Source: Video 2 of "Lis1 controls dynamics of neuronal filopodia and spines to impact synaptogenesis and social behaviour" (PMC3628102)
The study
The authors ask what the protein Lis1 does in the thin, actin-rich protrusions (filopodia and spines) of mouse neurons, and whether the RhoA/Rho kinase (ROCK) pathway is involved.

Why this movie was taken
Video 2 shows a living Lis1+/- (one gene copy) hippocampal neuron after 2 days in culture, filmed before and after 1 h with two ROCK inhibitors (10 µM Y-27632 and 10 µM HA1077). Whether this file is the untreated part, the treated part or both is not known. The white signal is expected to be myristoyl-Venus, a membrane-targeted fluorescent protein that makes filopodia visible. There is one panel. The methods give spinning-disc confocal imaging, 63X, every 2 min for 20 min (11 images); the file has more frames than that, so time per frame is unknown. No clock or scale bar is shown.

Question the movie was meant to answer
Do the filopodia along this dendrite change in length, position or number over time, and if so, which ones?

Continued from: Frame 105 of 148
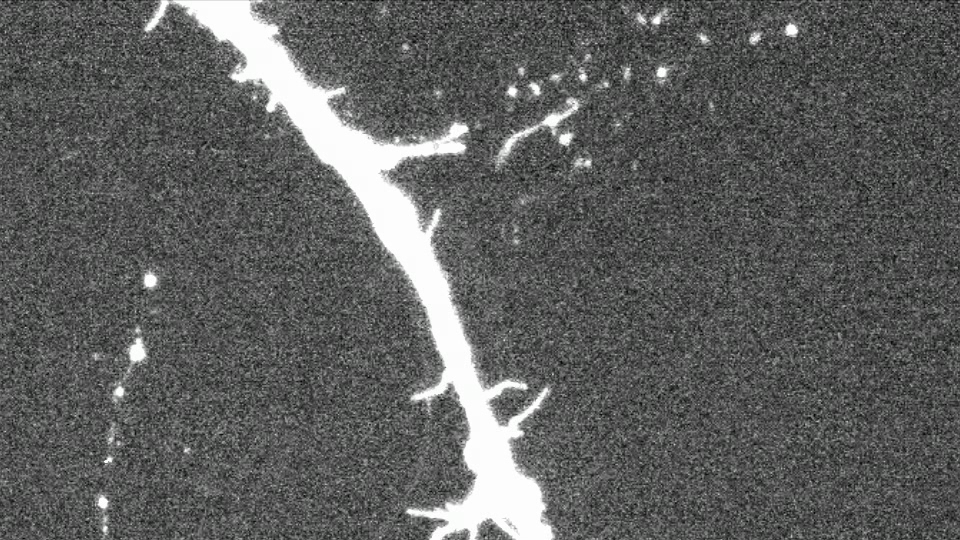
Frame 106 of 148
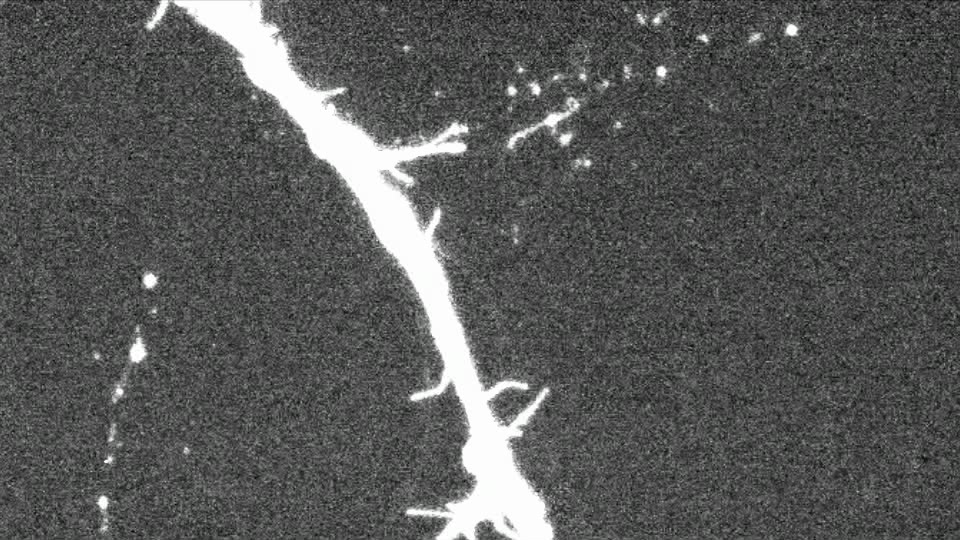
The dendrite withdraws both short protrusions on its upper shaft, leaving a smooth edge, and exposes a new short filopodium just below the base of the long one. Five protrusions have now been seen in only one image each, strengthening the view that many fail to stabilise, probably because disassembly and rearward flow soon overtake tip assembly. The new filopodium stands where the long one's broad base has drawn in, so it may have grown there or been a core already hidden in that membrane. Small projections flattened near this spot early in the movie, so the site may be reused.

The fork's arm now separates farther back along the long filopodium, while both ends stay put. An arm still tied to the membrane spot favours contact, or two strands partly unzipping, over a freely growing side branch, although focus could sharpen the split. Beyond it, the near end of the separate thin process has drawn back, so the gap to the long filopodium widens; it may have retracted or tilted out of focus. ROCK's state remains unknown.

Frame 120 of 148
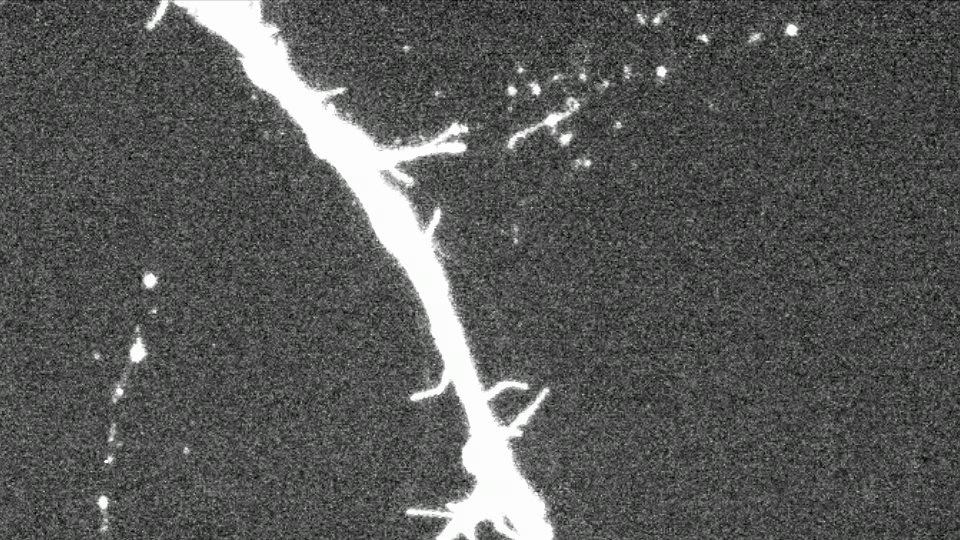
The filopodia do not change over this interval: the forked long filopodium, the short one just below its base, the hooked filopodium and the branch-point group all keep their lengths and tips. The eighth recorded image is almost certainly still being held, so the new short filopodium and the deeper split of the fork have each been sampled only once. The stillness says nothing about actin turnover.

Eight images span about 14 min if they are 2 min apart. The long and hooked filopodia have lasted throughout, so their actin is either replaced about as fast as it is lost or held by adhesion.

The next image can test the new filopodium. If it is absorbed, it joins the brief protrusions; if it survives, a bundle already hidden in the long filopodium's base becomes more plausible, though a newly stabilised one would look the same. ROCK's state remains unknown.

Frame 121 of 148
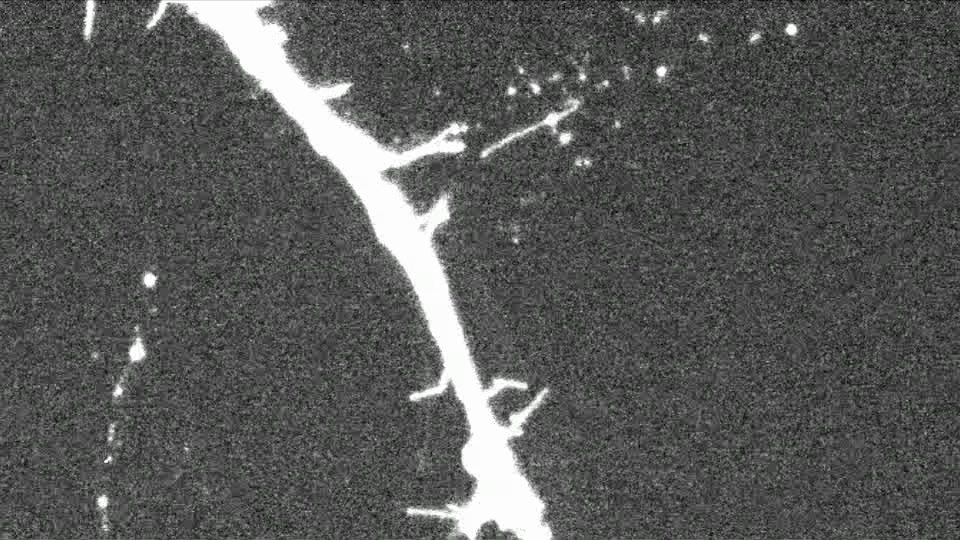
The dendrite takes back the short filopodium below the long one's base, the sixth protrusion seen in only one image. That favours failure to stabilise, probably as disassembly and rearward flow overtake tip assembly, although it could have folded back into the membrane.

Two persistent filopodia now advance and broaden together. The hooked one becomes a stubby lobe with a small gap at its base, nearly three times its former area, and reaches beyond its old tip; the short one above the long filopodium also lengthens and thickens. The branch-point filopodia gain only small spurs and the long one does not widen, so a focus shift across the whole field is unlikely. Local membrane protrusion, perhaps driven by branched actin, fits better, though local tilt remains possible.

The fork stays split nearly as deeply as before, while the common stalk now runs in line with its upper arm. Beyond it, the separate thin process straightens and its near end reaches toward the fork without visible contact; it may be extending or coming into focus. A new process also enters the field beside the shaft's upper end, its origin out of view. ROCK's state remains unknown.

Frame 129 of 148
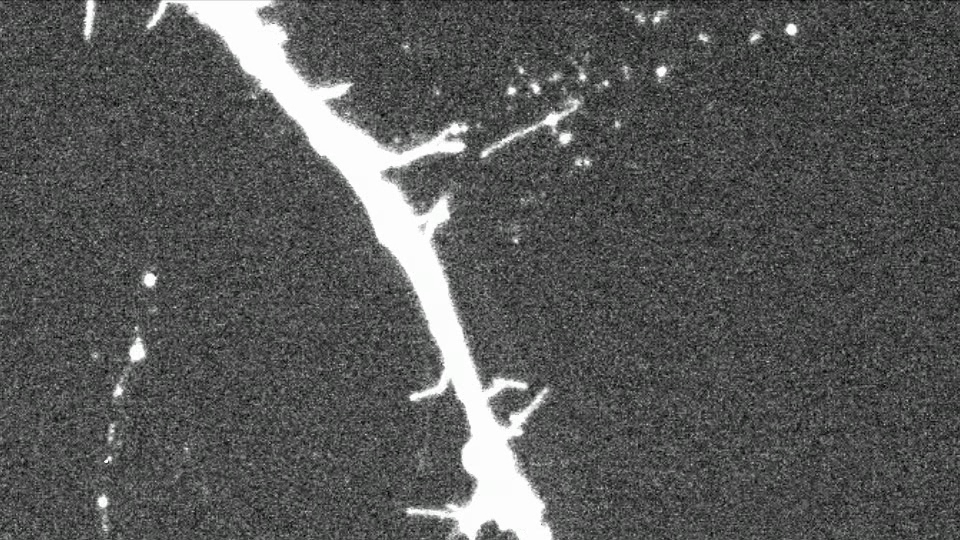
The filopodia do not change over this interval: the fork tip of the long filopodium, the stubby hooked lobe, the thickened short filopodium above and the branch-point group all keep their outlines, and the thin process beyond the fork comes no closer. The ninth recorded image is almost certainly still being held, so the broadening and the straightened process have each been sampled only once, and the stillness says nothing about actin turnover.

Nine images span about 16 min if they are 2 min apart. The next image can test the broadening: if the lobes narrow while their neighbours stay wide, local branched-actin spreading and collapse is favoured; if all narrow together, focus is. The thin process is also worth following, since further advance toward the fork would suggest tip-driven growth, whereas a return to its earlier broken outline would suggest a stretch passing through focus. ROCK's state remains unknown.

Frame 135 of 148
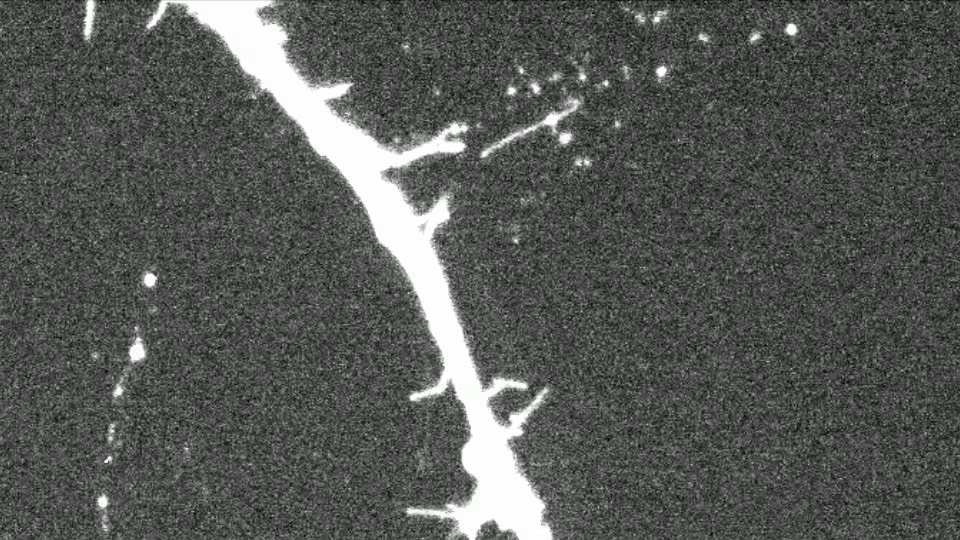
The filopodia show no change over this interval: the forked long filopodium, the stubby hooked lobe, the thickened short one above and the branch-point group keep their outlines, and the thin process beyond the fork does not advance. The ninth recorded image is almost certainly still being held, so the stillness says nothing about actin turnover.

If the 15-frame holds continue, only one more image fits. It can show whether the broadened filopodia narrow separately or together, but anything newly grown there cannot be followed.

The nine images do bear on the treatment. Each step altered a few protrusions while the long and hooked filopodia stayed recognisable, so a 1 h gap for drug exposure probably does not fall between any of them. This dendrite was therefore probably filmed in one condition throughout, with ROCK either active or inhibited; turnover alone cannot say which without the matching recording.

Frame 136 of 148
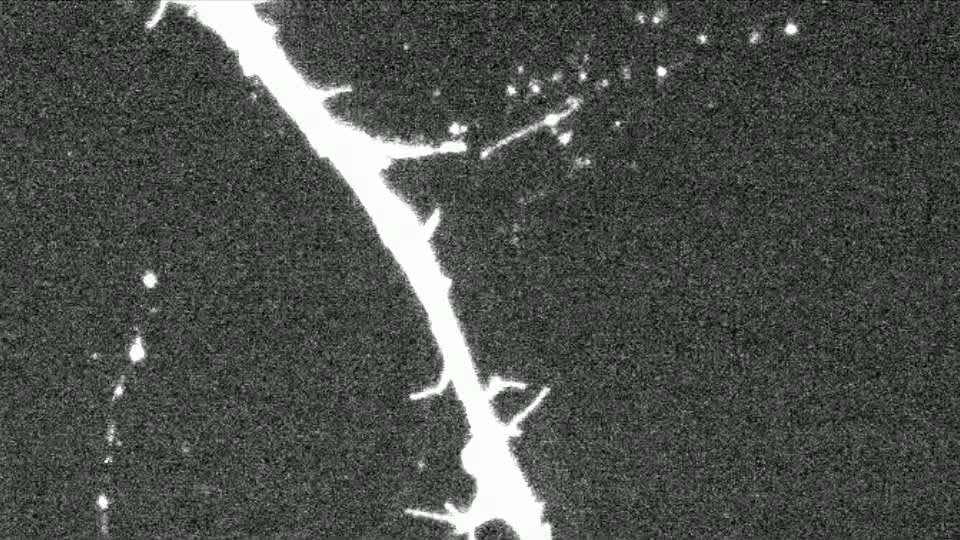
The long filopodium returns to a single shaft: its upper arm is gone, while the membrane spot that the arm had joined stays just off the tip. That favours a temporary contact or bridging strand over a growing side branch, although the arm may only have zippered into the main shaft. Its base now fills out along the dendrite.

The hooked filopodium shrinks from a stubby lobe to a short spike with its tip back at the earlier position, so its advance lasted one image. The short one above the long filopodium thins but keeps the reach it gained, and the straight branch-point filopodium slims modestly. Because the long filopodium's base widens at the same step and the hooked lobe's change is far larger than its neighbours', local, probably actin-driven, remodelling explains this better than focus alone. A new low bump below the hooked filopodium also points to local protrusion.

The thin process beyond the long filopodium neither advances nor breaks up, so active growth toward it is not supported. The process beside the shaft's upper end has left view, having been sampled once. This tenth image fits the 15-frame holds and is probably the last; ROCK's state remains unknown.

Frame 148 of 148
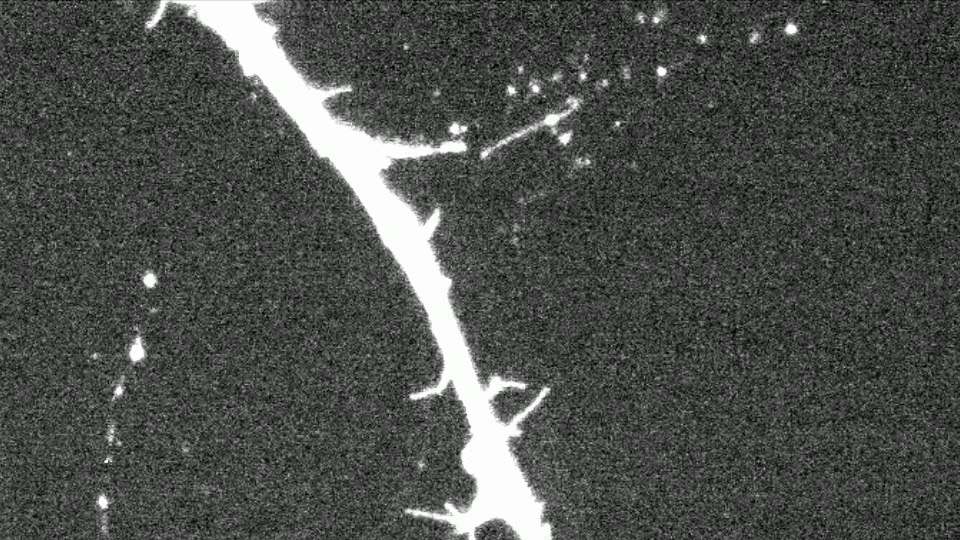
The filopodia do not change over this last interval. The single-shafted long filopodium, the hooked spike, the short one above and the branch-point group keep their outlines, so the tenth recorded image is almost certainly held to the end. The low bump below the hooked filopodium therefore cannot be followed.

Across ten images, about 18 min if they are 2 min apart, this dendrite keeps some filopodia while rebuilding others. The long, hooked and short pointed ones persist with reshaped bases, one at the upper end lengthens then shortens, and six brief protrusions are each seen only once. That count is approximate, since focus may have hidden or revealed some, and shorter-lived ones would be missed. At the branch, a broad arm draws back and leaves a slender filopodium whose tip has not moved. Local differences in actin assembly, disassembly and adhesion probably explain the contrast, though membrane label cannot show them.

These filopodia are not uniformly immobile. The study's other recording of this dendrite looks more like the end of this one than its beginning, so this part is probably the earlier, untreated one. If so, the turnover seen here belongs to the Lis1+/- neuron before ROCK inhibition.

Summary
Filopodia are actin-supported membrane fingers. From other work, tip assembly extends dendritic filopodia, while myosin-driven rearward flow withdraws them (PMC9998662). RhoA/ROCK can shift this balance through myosin II and cofilin. Here the myr-Venus label shows only the membrane. The file holds ten recorded images, nearly all for 15 frames, so if they are 2 min apart it spans about 18 min.

The dendrite keeps its long, hooked and short pointed filopodia and the longer ones near the branch point, while rebuilding others. Two protrusions appear at about 2 min and are gone by 4. The upper-end filopodium lengthens at 8 min and shortens at 10, when another arises opposite the hooked one; that one is lost at 12, as two more appear. These give way at 14 min to a short one under the long filopodium, gone by 16. The long filopodium is forked from 12 to 16 min and single at 18. The hooked one swells to nearly three times its area at 16 min and shrinks back at 18. Several bases widen and narrow, partly perhaps through focus.

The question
Yes, some filopodia change in number, length or shape, and others persist. Six protrusions each appear in one recorded image (from frames 16, 76, 91 and 106; losses at 31, 91, 106 and 121). The upper-end filopodium changes length at 61 and 76. The long filopodium's fork comes and goes at 91 and 136, while its main tip, like those of the longer branch-point filopodia, stays almost in place. Sparse sampling, focus and a saturated edge make counts approximate.

The study's other recording shows this same dendrite, so this is half of the before-and-after pair of Video 2. This half is probably the untreated one: its later images resemble the other recording more than its first do. In the other recording, several protrusions reach two to three shaft widths, whereas the brief ones here stay under one. That fits ROCK inhibition letting filopodia grow longer, as the ROCK inhibitor Y-27632 does in untreated mouse hippocampal neurons (PMC4956198), but it is one dendrite and the order is inferred. The pair cannot show what Lis1 loss does.

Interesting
First, the tips of seven filopodia hold almost the same positions for most of both recordings, while their bases reshape. The long filopodium's base even lies farther along the shaft in the other recording, with its tip unmoved. Tip adhesion would explain this, with actin remodelling the base. The pattern is clear, the cause a good guess. Total internal reflection imaging of paxillin with an actin label, plus Arp2/3 inhibition, would test it.

Second, the branch region reorganises: a broad arm present at the start draws back, most sharply at frame 76, leaving a slender filopodium whose exposed length more than doubles between frames 16 and 148 with its tip in place, and an arched gap. Membrane there is probably withdrawing between anchored filopodia. The same slender filopodium in the other recording argues against a passing focus change. Z-stacks with actin and microtubule labels would show the cause.

Third, the thin process beyond the long filopodium has its near end farther away at frame 120 than at the start, but closer at the end. It could be an exploring process approaching a partner, or a tilted one crossing focus. Confidence is low; two-colour labelling of separate neurons and faster z-stacks would decide.

